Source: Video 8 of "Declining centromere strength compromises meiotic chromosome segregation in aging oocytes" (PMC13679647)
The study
The authors compare eggs from young and older female mice, and use TRIM-Away (an injected antibody plus TRIM21 mRNA, which sends the antibody's target for degradation) to remove the centromere protein CENP-A from oocytes. They also add extra CENP-C, an inner kinetochore protein, and film meiosis live.

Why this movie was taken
It is one of four conditions in a set combining control or CENP-A TRIM-Away with mNeonGreen alone or mNeonGreen-CENP-C. This oocyte is a control: it received TRIM21 mRNA with non-specific control IgG, so CENP-A is not targeted, plus mRNA for mNeonGreen-CENP-C. Chromosomes carry H2B-mScarlet (magenta), the only channel labelled in the frames; the mNeonGreen signal does not appear to be shown. It is a confocal time-lapse, one z-stack every 6 min, in a single panel. Filming starts at germinal vesicle breakdown (GVBD); the printed clock runs from 0.0 to 14.2 h. Scale bar 10 µm.

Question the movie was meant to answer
How do the chromosomes behave over time during meiotic division in a control oocyte that expresses extra CENP-C?

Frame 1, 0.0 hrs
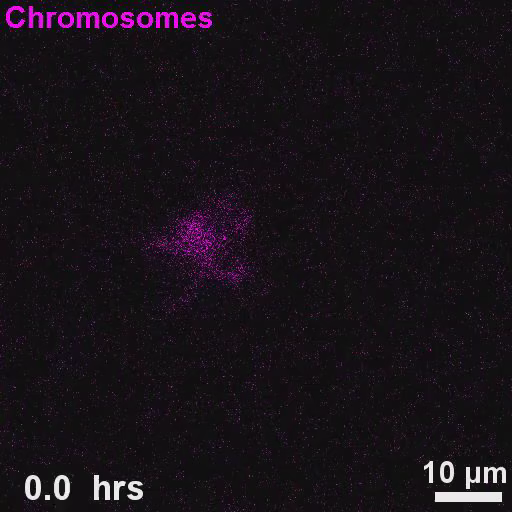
A mouse oocyte is leaving its long prophase arrest and starting meiosis I, with 20 bivalents (paired homologues joined by crossovers and arm cohesion) that it must sort between a large egg and a small polar body. Normally, CDK1 activation dissolves the nuclear envelope, the chromosomes condense, and a spindle lacking centrioles assembles around them over several hours. Each bivalent attaches through kinetochores built on CENP-A chromatin, where CENP-C links the centromere to the microtubule-binding machinery. Once the attachments satisfy the checkpoint, APC/C triggers separase, and the homologues separate while sister chromatids stay together. Here the control IgG gives TRIM21 no CENP-A to destroy, so the cell tests whether extra CENP-C alone disturbs this sequence when CENP-A is left intact.

At GVBD, the H2B-mScarlet-labelled chromatin lies in one loose, patchy territory about 16 µm across, with a denser core and fainter extensions, probably the space of the former nucleus. The chromatin is not yet resolved as separate bivalents, which fits early condensation, although the weak signal, perhaps from H2B reporter still being translated, would also blur them. There is no plate yet. Spindle, kinetochores, envelope and cell cortex are unlabelled, so their state must be inferred from the chromosomes.

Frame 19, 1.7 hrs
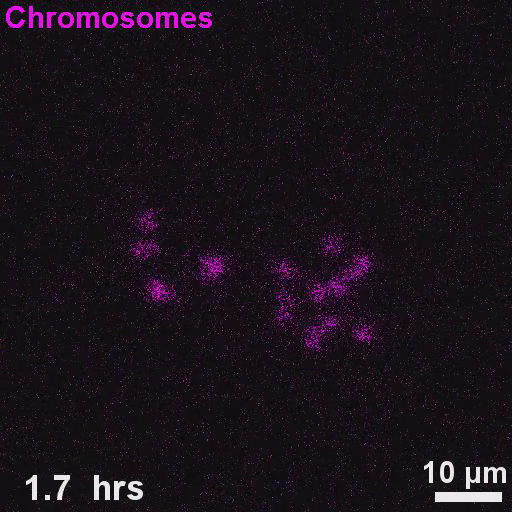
The oocyte has condensed its chromatin into separate bodies and scattered them, as expected in early prometaphase. The chromatin first drew together slightly, then opened into clumps by 0.5 h. The sharpest spread followed, from about 16 to 31 µm across by 0.8 h. Discrete bodies, probably bivalents, were resolved by 1.1 h, after which the spread slowed, reaching about 40 µm along its longest line now.

Condensin-driven compaction probably individualises the bivalents, while microtubules growing from acentriolar organising centres push and carry them outward. In other mouse oocytes, bivalents move over the surface of a spherical early spindle before gathering into a belt around it [PMC12457643]; this dispersal fits that stage. It is wide and elongated, but a matching oocyte with mNeonGreen alone also scattered to about 36 µm, so wide scattering alone is no sign of a CENP-C effect.

Four or so bodies now sit apart from a larger group. This is not anaphase: no plate preceded it, the groups are unequal, and it is far too early. About a dozen bodies are distinguishable, so some of the 20 bivalents probably overlap or lie out of view. Any effect of extra CENP-C cannot yet be judged.

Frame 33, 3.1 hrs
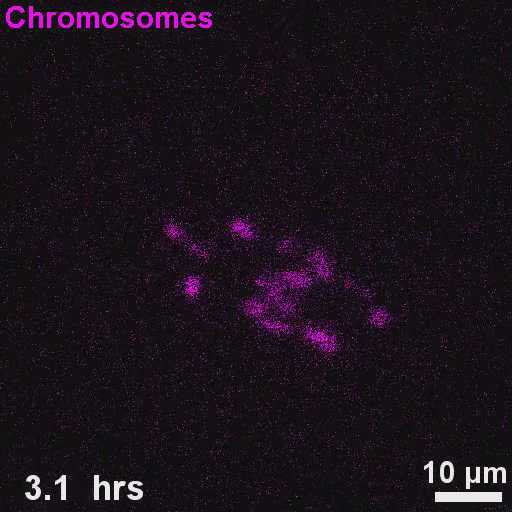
The oocyte has stopped scattering its bivalents and is starting to regroup them, but it remains in prometaphase. The spread peaked near 43 µm around 1.9-2.1 h, shrank to about 33 µm by 2.4 h, then opened slightly again to about 36 µm by 2.9-3.1 h, so the gathering is not yet one-way. Bodies also came to occupy the gap between the smaller and larger groups, supporting the earlier reading that the split was not anaphase.

The bivalents kept changing their arrangement, from an irregular chain at 2.4 h to a central cluster from 2.9 h. Several now form an arc beside a chromatin-poor space, while about five bodies remain peripheral. Microtubules probably occupy that space, with bivalents riding along the surface of the young spindle, though a projected view could create the same outline.

Motors such as CENP-E and chromokinesins probably drive much of this gathering, before stable kinetochore fibres form. No plate by 3.1 h is normal for mouse meiosis I. A matching mNeonGreen-alone oocyte had already gathered to about 22 µm by this time, so regrouping is slower here, but one oocyte of each kind cannot tie that to extra CENP-C.

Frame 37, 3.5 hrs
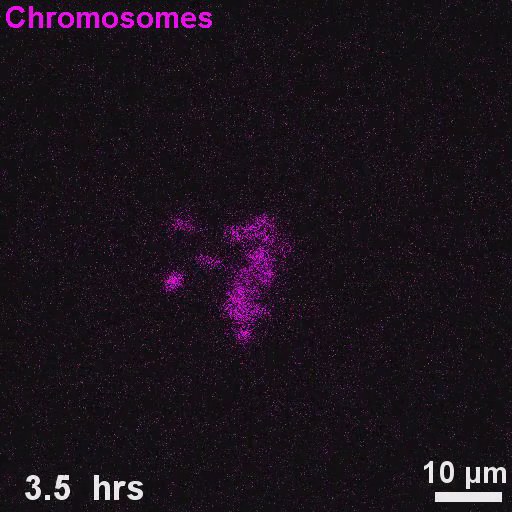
The oocyte is now gathering most of its bivalents into a band, passing from scattered prometaphase toward congression. The chromatin's longest span shrank steadily from about 36 to 22 µm in roughly 24 min. The body on the far side moved inward and merged, the chromatin-poor space closed, and bodies from the outlying chain joined the band's end.

The band is about 19 µm long and irregular, and three bodies still lie to one side, so this is not a metaphase plate. They probably sit toward one pole of the forming spindle, awaiting transport to its middle. Narrowing along mainly one axis fits bipolar forces aligning bivalents, probably through chromokinesins and CENP-E with still-unstable kinetochore attachments. However, a belt of bivalents turning edge-on would also close the space, and the unlabelled spindle cannot separate the two.

Extra CENP-C has not blocked this first gathering; whether attachments become correct and stable remains unknown.

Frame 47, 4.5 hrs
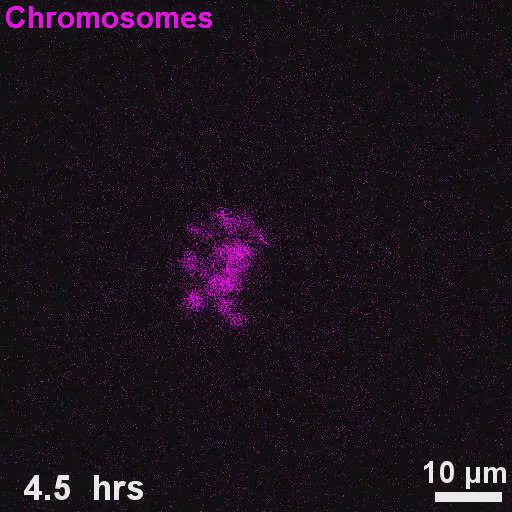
The oocyte has drawn its outlying bivalents into the main group, but it remains in prometaphase. The recruitment was quick: by about 3.7 h the separate bodies lay close to the rest. The chromatin then tightened to an irregular cluster roughly 14 by 18 µm and has changed little in overall size since about 4.0 h. One compact body stays at the margin throughout, so its alignment lags.

The band seen at 3.5 h did not sharpen into a plate; it broke into clumps that kept regrouping and changing tilt. That suggests a transient arrangement, or a belt seen briefly edge-on. The bivalents are probably held near the middle of a young spindle by motors and polar ejection forces, while Aurora kinases release faulty kinetochore attachments. In other mouse oocytes, repeated correction precedes stable biorientation, so continued shuffling at 4.5 h is unremarkable. Extra CENP-C has not prevented congression of the stragglers, but attachment quality is not visible here.

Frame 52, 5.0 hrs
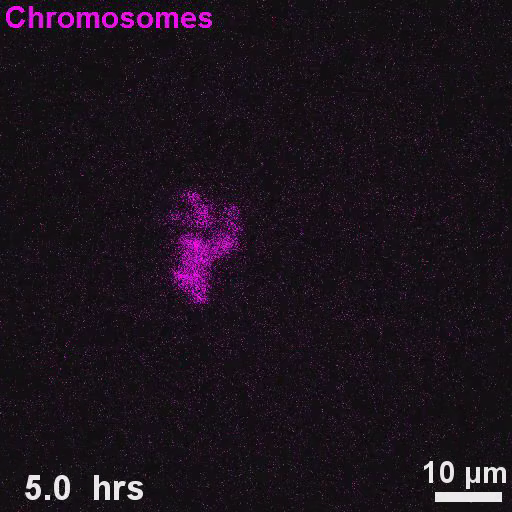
The oocyte is packing more of its bivalents into a common mass, but it is still in prometaphase with no stable plate. The bodies along one flank joined the main group by about 4.7 h, briefly giving a slanted band. The lagging compact body at the end was drawn in more slowly and is now barely separable from the mass, although overlap in depth could also hide it. Meanwhile the opposite end stayed loose: its bivalents kept regrouping and now fork around a small gap. The group has narrowed only slightly, to about 12 by 17 µm.

One end is therefore compacting ahead of the other, probably because motors and intermittent kinetochore attachments hold bivalents near the spindle middle before all are stably bioriented.

The whole group also shifted steadily by 4-5 µm from 4.6 h. The oocyte's faint background outline held still meanwhile, so drift does not explain this: the group went from about 6 to 10 µm from the oocyte's centre. The young spindle has probably begun to migrate toward the cortex, though the oocyte rolling in place could contribute. Extra CENP-C still shows no evident block to congression.

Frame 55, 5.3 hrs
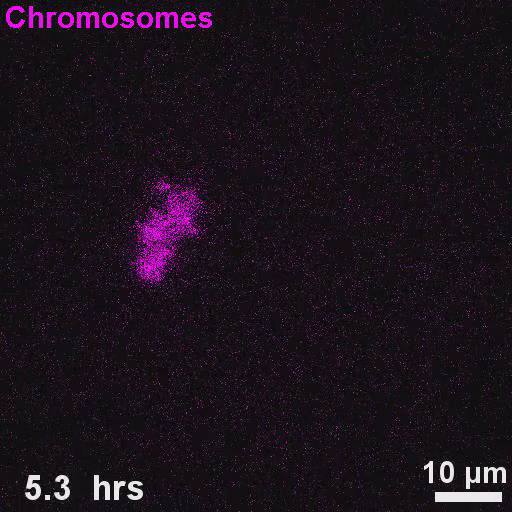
The oocyte has closed its loose end and is drawing its bivalents into a slanted band, a late-prometaphase step toward a plate. The two arms of the fork came together first, by about 5.2 h, leaving one small body just outside that end. The compact body at the opposite end stayed a distinct nub until then and now merges with the mass, although overlap in depth could hide it. The band is about 16 µm long and roughly 7-9 µm across, still lumpy and stepped, so alignment is incomplete.

Narrowing across the band fits bivalents being pulled and pushed toward the middle of a bipolar spindle, probably as more kinetochores gain opposed attachments. A belt turning edge-on could look similar, and an earlier band broke up again.

The group also moved about 6 µm as a unit while rearranging, fastest in the last few minutes, and now lies about 15 µm from the centre of an oocyte whose outline has not moved. Spindle migration is therefore likely and whole-oocyte drift is not the cause, although rolling in place remains possible. Extra CENP-C shows no visible block to congression.

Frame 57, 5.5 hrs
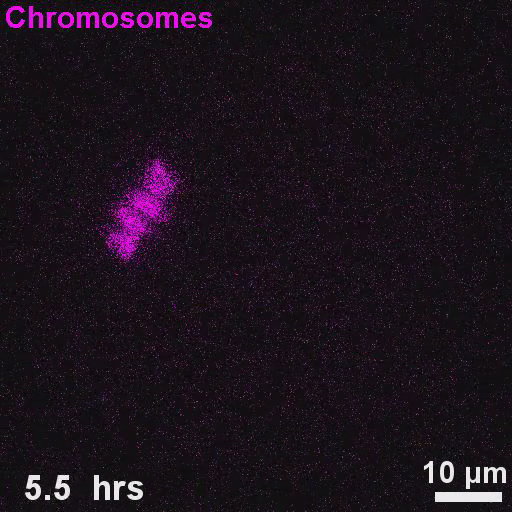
The oocyte has straightened its slanted band into something close to a metaphase plate, its most ordered arrangement so far. The small body outside one end joined first, forming a hooked tip by 5.4 h, and that tip now lies in line with the rest. The stepped outline has largely gone: the band is still about 16 µm long but only about 6 µm across, and no body is clearly separate.

Bringing the last outlier into line fits congression along a bipolar spindle, probably as its kinetochores gain microtubules from both poles. The band still consists of three or four clumps with notches between them, so bivalents are probably not yet all tightly bioriented, and two earlier frames are too few to call this plate stable.

The band also moved about another 5 µm in the same direction without turning much. It is now about 20 µm from the centre of an oocyte roughly 32 µm in radius whose outline stays still, so the spindle is probably migrating toward the cortex, which in other mouse oocytes depends on a cytoplasmic actin network [PMC8448345]. Extra CENP-C has not prevented near-complete alignment by 5.5 h.

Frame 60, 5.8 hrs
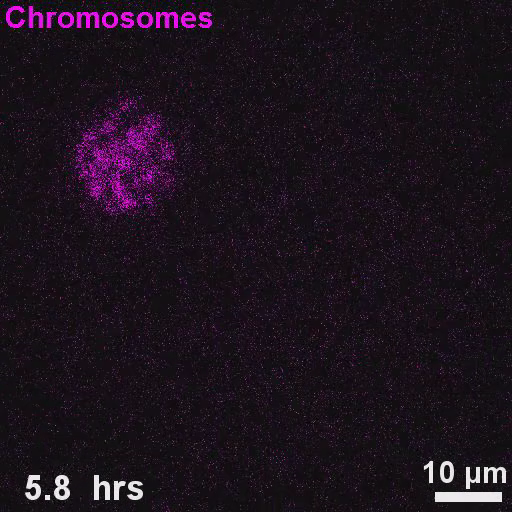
The oocyte has most likely swung its young spindle so that the plate, seen nearly edge-on at 5.5 h, is now viewed almost face-on. The chromatin widened progressively across the band's short axis, from about 6 to 15 µm in 18 min, while its long dimension changed little, from about 16 to 18 µm. The signal became fainter and patchier as it spread into a rounded disc, as expected if bivalents that overlapped along the line of sight now lie side by side; the total signal did not fall, so nothing left the imaged depth.

The widening runs along the likely spindle axis, so homologues beginning to part would also contribute. Real loss of alignment could widen the group too, but no bivalent moves clearly away from it. The disc resembles the cluster at 4.0-4.5 h, so that earlier band may have tilted rather than broken up.

The group also moved about 8 µm onward and now lies about 26 µm from the oocyte's centre, within about 6 µm of its edge in projection, while the outline stays still. The spindle has probably reached the cortical region, turning as it went, although rolling of the oocyte in place could give the same view. Extra CENP-C therefore still shows no clear disruption.

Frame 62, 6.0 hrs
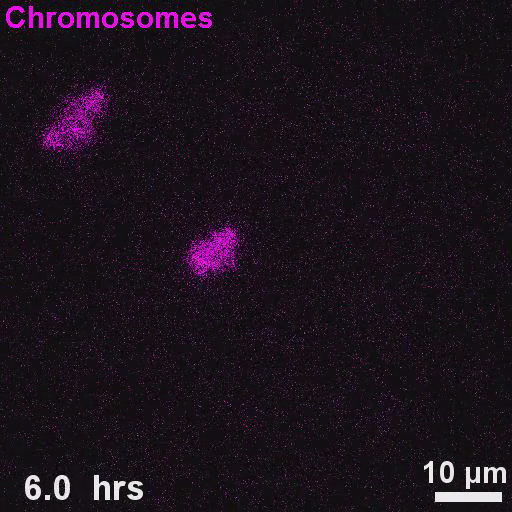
The oocyte has entered anaphase I, separating its chromatin into two sets, presumably homologues. APC/C probably released separase to cut arm cohesin, while protected centromeric cohesin holds sisters together. The two masses were about 17 µm apart by 5.9 h, already divided by a clear gap, and reached about 28 µm by 6.0 h. They moved oppositely at similar speed, probably through kinetochore fibres plus spindle elongation.

Both sets also changed from broad patches to compact bars, about 12-13 and 9 µm long, lying across the separation axis. Poleward clustering fits this, as does the spindle turning into the imaging plane, which would inflate the apparent speed. No lagging chromosome or bridge is visible, though the faint signal could hide one.

The widening at 5.8 h, read mainly as rotation, probably included early homologue separation. The leading set already lies about 3 µm beyond the oocyte's former circular outline, so it is probably being carried into a protrusion; in other mouse oocytes, protrusion of the cortex also begins only once anaphase starts [PMC6168559]. Extra CENP-C has not blocked anaphase; correct segregation cannot be judged without counting.

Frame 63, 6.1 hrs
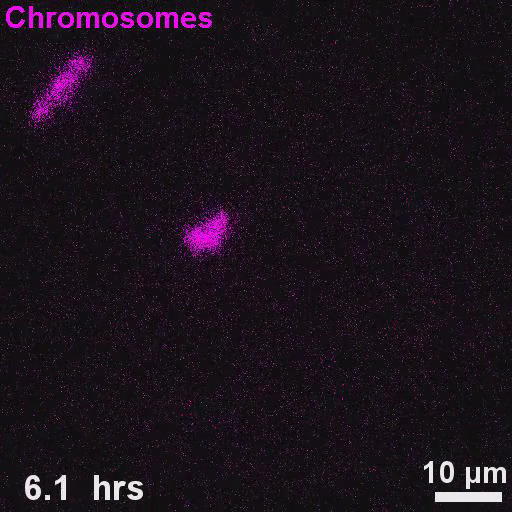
The oocyte is in late anaphase I, and its two chromosome sets have nearly stopped moving apart: the gap between their centres grew only from about 28 to 31 µm, after a jump of about 11 µm in the previous step. Kinetochore fibre shortening and spindle elongation are probably close to their limit, although a spindle settling into the imaging plane would exaggerate the earlier speed.

The leading set has flattened into a straight bar about 13 µm long and 4-5 µm across, as expected if its chromosomes reach the pole together or the set has turned edge-on. The other set has contracted into a denser wedge about 8-9 µm long. No chromatin is visible between them, so gross lagging remains unsupported.

Both sets also shifted the same way, by about 5.5 and 3 µm, while the oocyte's outline stayed in place. The leading set now lies about 8 µm beyond that outline and the other about 10 µm from the oocyte's centre. The spindle is therefore probably pushing its leading end out through the cortex, as other mouse oocytes do with actin after anaphase begins [PMC6168559]. The leading set is the one bound for the polar body, although the membrane itself is not resolved.

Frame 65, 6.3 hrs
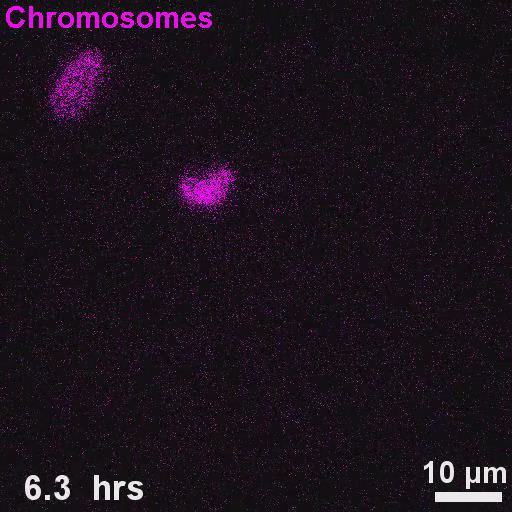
The oocyte appears to have finished pushing its chromosome sets apart, and they now draw closer in view: their centres went from about 31 to 28 to 25 µm in 12 min. The leading set shifted only about 2 µm, while the other moved about 7 µm, mostly toward it.

The anaphase spindle is probably tilting out of the imaging plane. The leading set broadened from a 4-5 µm bar to a fainter oval about 12 by 7 µm, as expected of a disc-like set turned partly face-on. A tilt of roughly 35° would account for both this widening and the shorter spacing. Real shortening, as cytokinesis compresses the spindle midzone, could contribute, but without spindle or membrane labels the two cannot be separated.

The other set opened from a wedge into a crescent about 8-9 µm long, still compact, and moved from about 10 to 14 µm from the oocyte's centre. The leading set stays 6-7 µm beyond the oocyte's outline, which fits a set held in the forming polar body. No chromatin is visible in the gap, so extra CENP-C has caused no evident lagging.

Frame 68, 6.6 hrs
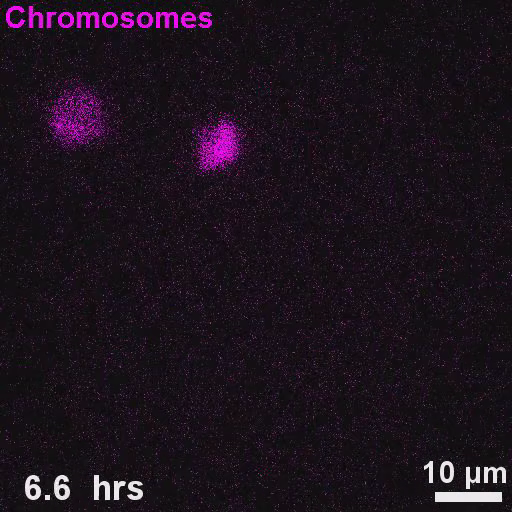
The oocyte is turning its divided chromosome pair about a point between the two sets, while they also draw closer. The leading set moved about 5 µm and the other about 6.5 µm in nearly opposite directions. The axis joining them swung by nearly 30°, slowing with each step, and their spacing fell steadily from about 25 to 22 µm. A late anaphase spindle probably rotates here as the cell divides; the oocyte's outline stays in place, although the cell rolling within it could look the same. Tilt out of plane, midzone compression by a closing furrow, or both could shorten the spacing.

The leading set changed from an oval of 12 by 7 µm to a fainter disc about 9 µm across. Its length shrank as its width grew, so tilt alone does not explain this, and its chromosomes may be rearranging or loosening. The other set stayed compact and turned with the axis.

The leading set slides along the oocyte's edge yet remains 2-3 µm outside the outline, while the other set stays inside, about 19 µm from the centre. The leading set is therefore still the polar body set, and its movement shows that the young polar body, or the whole cell, is turning. The gap still shows no lagging chromatin.

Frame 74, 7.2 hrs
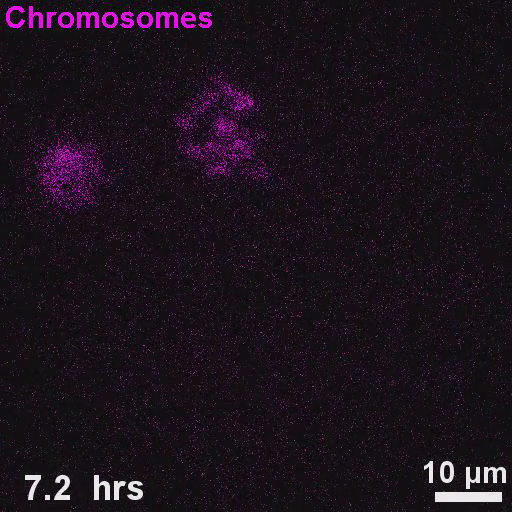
The oocyte is most likely passing from meiosis I into meiosis II: one chromosome set loosens for a new spindle while the other stays together. The formerly compact set lengthened from about 9 µm at 6.7 h to 16 µm by 7.0 h, shedding a short tail, then widened to about 12-13 µm with separate clumps around chromatin-poor gaps. Turning alone would not readily enlarge both dimensions and resolve clumps, though it may contribute.

This set is the egg's: it lies inside the oocyte's outline, about 20 µm from the centre. Its sister pairs are probably released as anaphase microtubules reorganise and CDK1 activity rises again without DNA replication. In other mouse oocytes chromosomes individualise roughly 80 min after anaphase onset [PMC6680117], and the clumps here resolve about that long after 5.9 h. The leading set stays a smooth disc about 10-11 µm across at the oocyte's edge, which fits confinement in a polar body, although the cleavage itself is unseen.

The joining axis swung another 25-30°, fastest at first, while spacing fell to about 19 µm by 6.8 h, then recovered to 23-24 µm, so compression of the midzone is unlikely to be the only cause of the shortening. Extra CENP-C has not prevented this transition; the clumps are too blurred to count.

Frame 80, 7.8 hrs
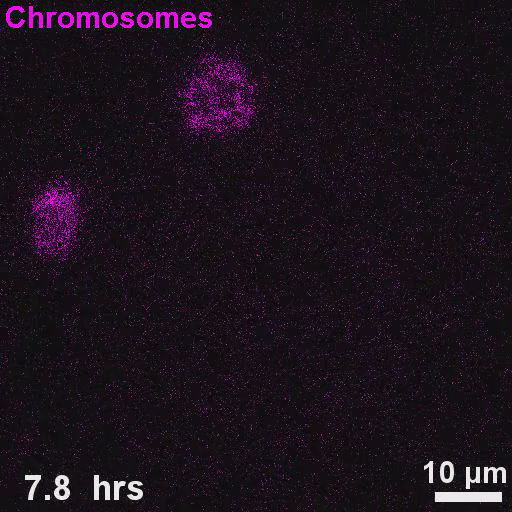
The egg's chromosomes are probably being regathered by a young meiosis II spindle, in a prometaphase-like step that still lacks a fixed plate. The loosened set first tightened into a core, with two small bodies still outside it at 7.4 h. By 7.5 h these had been taken into a tilted, lumpy band about 15 by 7-9 µm. That band shortened and then broadened, becoming a rounded group about 12 µm across with a dimmer middle. A plate or belt of sister pairs turning toward a view down the spindle axis would look like this, although renewed loosening could too.

The polar body set stayed smooth and in one piece but changed from a disc to an oval about 12 by 7 µm, probably by turning partly edge-on. It slid further along the oocyte's edge, while the egg's set moved outward from about 20 to 25 µm from the oocyte's centre. The axis joining them therefore swung another 20° or so and their spacing rose from about 23 to 30 µm. The new spindle is probably being drawn to the cortex, where meiosis II spindles normally sit [PMC8448345]. Since the two sets now move on their own, this spacing no longer reports spindle tilt. Extra CENP-C has not prevented regrouping.

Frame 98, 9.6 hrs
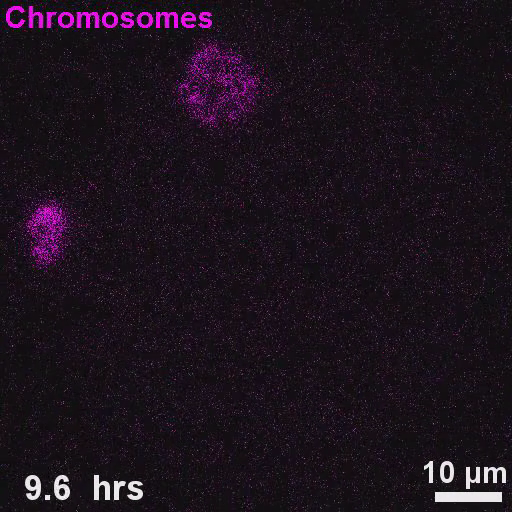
The egg has most likely settled toward metaphase II, keeping its sister pairs in one face-on plate for almost two hours. The group stays about 12 µm across, with blurred bodies around a dimmer middle. Its outline fluctuates, but no body leaves and no division follows, which weakens the renewed loosening considered at 7.8 h. A ring of sister pairs seen down the spindle axis would look like this. In other mouse eggs, Emi2 restrains APC/C and holds metaphase II until fertilisation; such an arrest is likely here, although alignment along the axis is hidden.

The group came to rest by about 8.1 h some 27-28 µm from the centre of the egg, close to its edge, as expected of a meiosis II spindle held near the cortex.

The polar body set shrank mainly by 8.4 h, from about 12 by 7 to 10 by 5.5 µm, becoming brighter at its peak without gaining total signal, and finally slightly two-lobed. Loss in both dimensions suggests compaction, perhaps with some turning. It lies at the oocyte's edge, 34 µm from the egg's set, and their fast rotation has ceased, fitting completed division and an extruded polar body. Extra CENP-C causes no visible dispersal; sister attachment cannot be judged.

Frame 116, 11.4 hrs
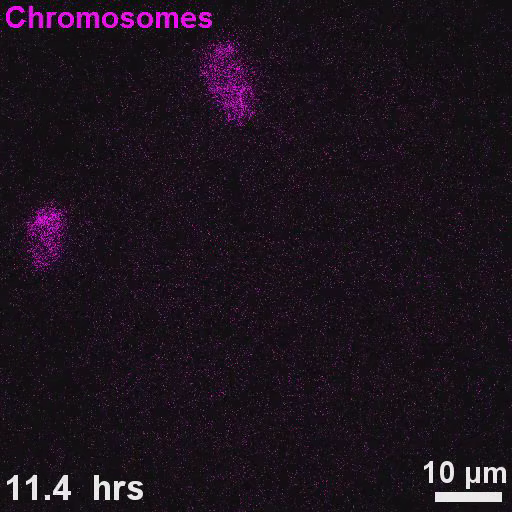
The egg has probably turned its meiosis II spindle from nearly end-on to side-on, revealing its sister pairs in a single band. It did so in two steps: the rounded group became an oval by about 10.0 h, its width falling from about 11 to 9 µm, held that shape, then narrowed again from 10.7 h to 7-8 µm or less. Its long dimension held at about 12-13 µm and its signal became denser, as expected of a disc seen edge-on. This supports the face-on plate inferred at 9.6 h, although further congression could add to the narrowing.

The band now runs roughly along the oocyte's radius, within about 20° in this view, so the spindle, which should lie across it, is probably parallel to the nearby cortex. That is how arrested mouse eggs hold their meiosis II spindle [PMC8448345].

The polar body set kept its position and its size, about 10 by 6 µm, and the oocyte's outline did not move, so spindle turning within the egg is likelier than the whole oocyte rolling. The band still rocks in tilt, but no body lies clearly outside it and the sisters have not separated, which fits metaphase II arrest. Residual tilt or loose alignment is possible. Extra CENP-C has not visibly prevented plate formation.

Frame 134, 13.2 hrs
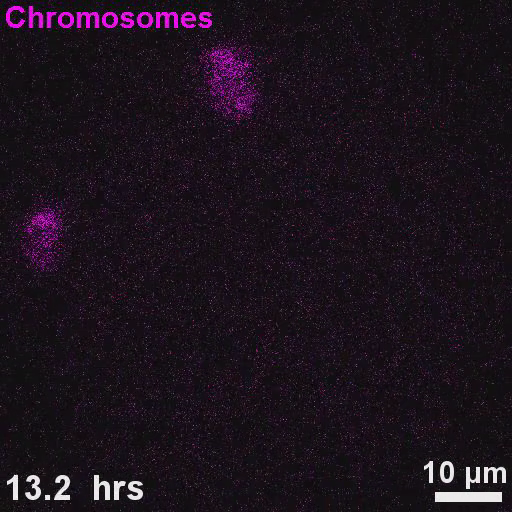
The egg is holding its sister pairs in a band and does not enter anaphase II, which strengthens the case for metaphase II arrest. The band has now lasted about 2.4 h. It remains about 11-13 µm long and mostly 6-7 µm wide, apart from a brief widening of about 1-2 µm near 12.9-13.1 h that reversed, probably a small tilt of the spindle. No body leaves it and it does not split.

Its persistence fits a balance in which kinetochore microtubules pull sister centromeres toward opposite poles while protected centromeric cohesin resists, with Emi2 probably keeping APC/C, and therefore separase, inactive. The polar body set also keeps its place and its size, roughly 36 µm away, but it dims faster than the egg's set, losing nearly 30% of its signal over this interval against about 13%. Bleaching shared by both cannot explain the difference. The polar body may be losing H2B or chromatin as it deteriorates, though a change in its depth or focus could also dim it.

Extra CENP-C causes no visible scattering or early sister separation, although individual pairs and their attachments are unresolved.

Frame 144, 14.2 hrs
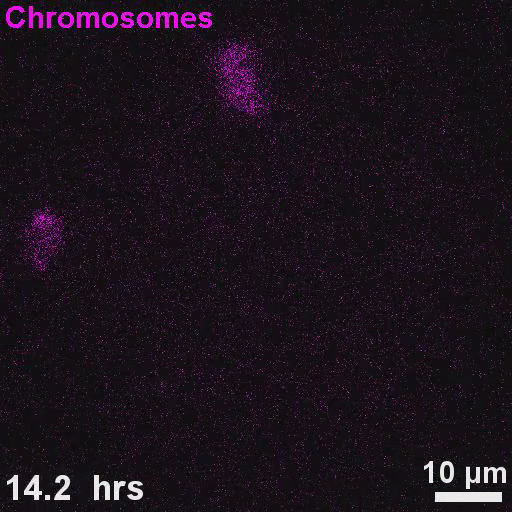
The egg ends the film still holding its sister pairs in one band, as expected of metaphase II arrest. The band has now lasted about 3.5 h, and about 8 h have passed since anaphase I without a second division. It stays about 11-13 µm long and 6-7 µm wide. Its edges and tilt fluctuate slightly, but no body leaves it, so sister centromeric cohesion and spindle forces are probably still in balance. The polar body set has not moved, and the band lies only 1-2 µm farther from it, too little to distinguish spindle drift from noise. Both sets are faint, but the polar body's has fallen to about half the egg's, from about four fifths at 9 h, so something besides shared bleaching, perhaps polar body deterioration or a focus change, is dimming it.

Over the whole film, this control oocyte with CENP-A untargeted gathered its bivalents, moved them to the cortex, divided them once without visible laggards and formed a second plate. Extra CENP-C therefore did not visibly block meiosis. Homologues parted at about 5.9 h, close to the 6.3 h of a matching mNeonGreen-alone oocyte, so no gross change in timing is evident, but single oocytes prove little and subtle attachment or counting errors remain hidden.

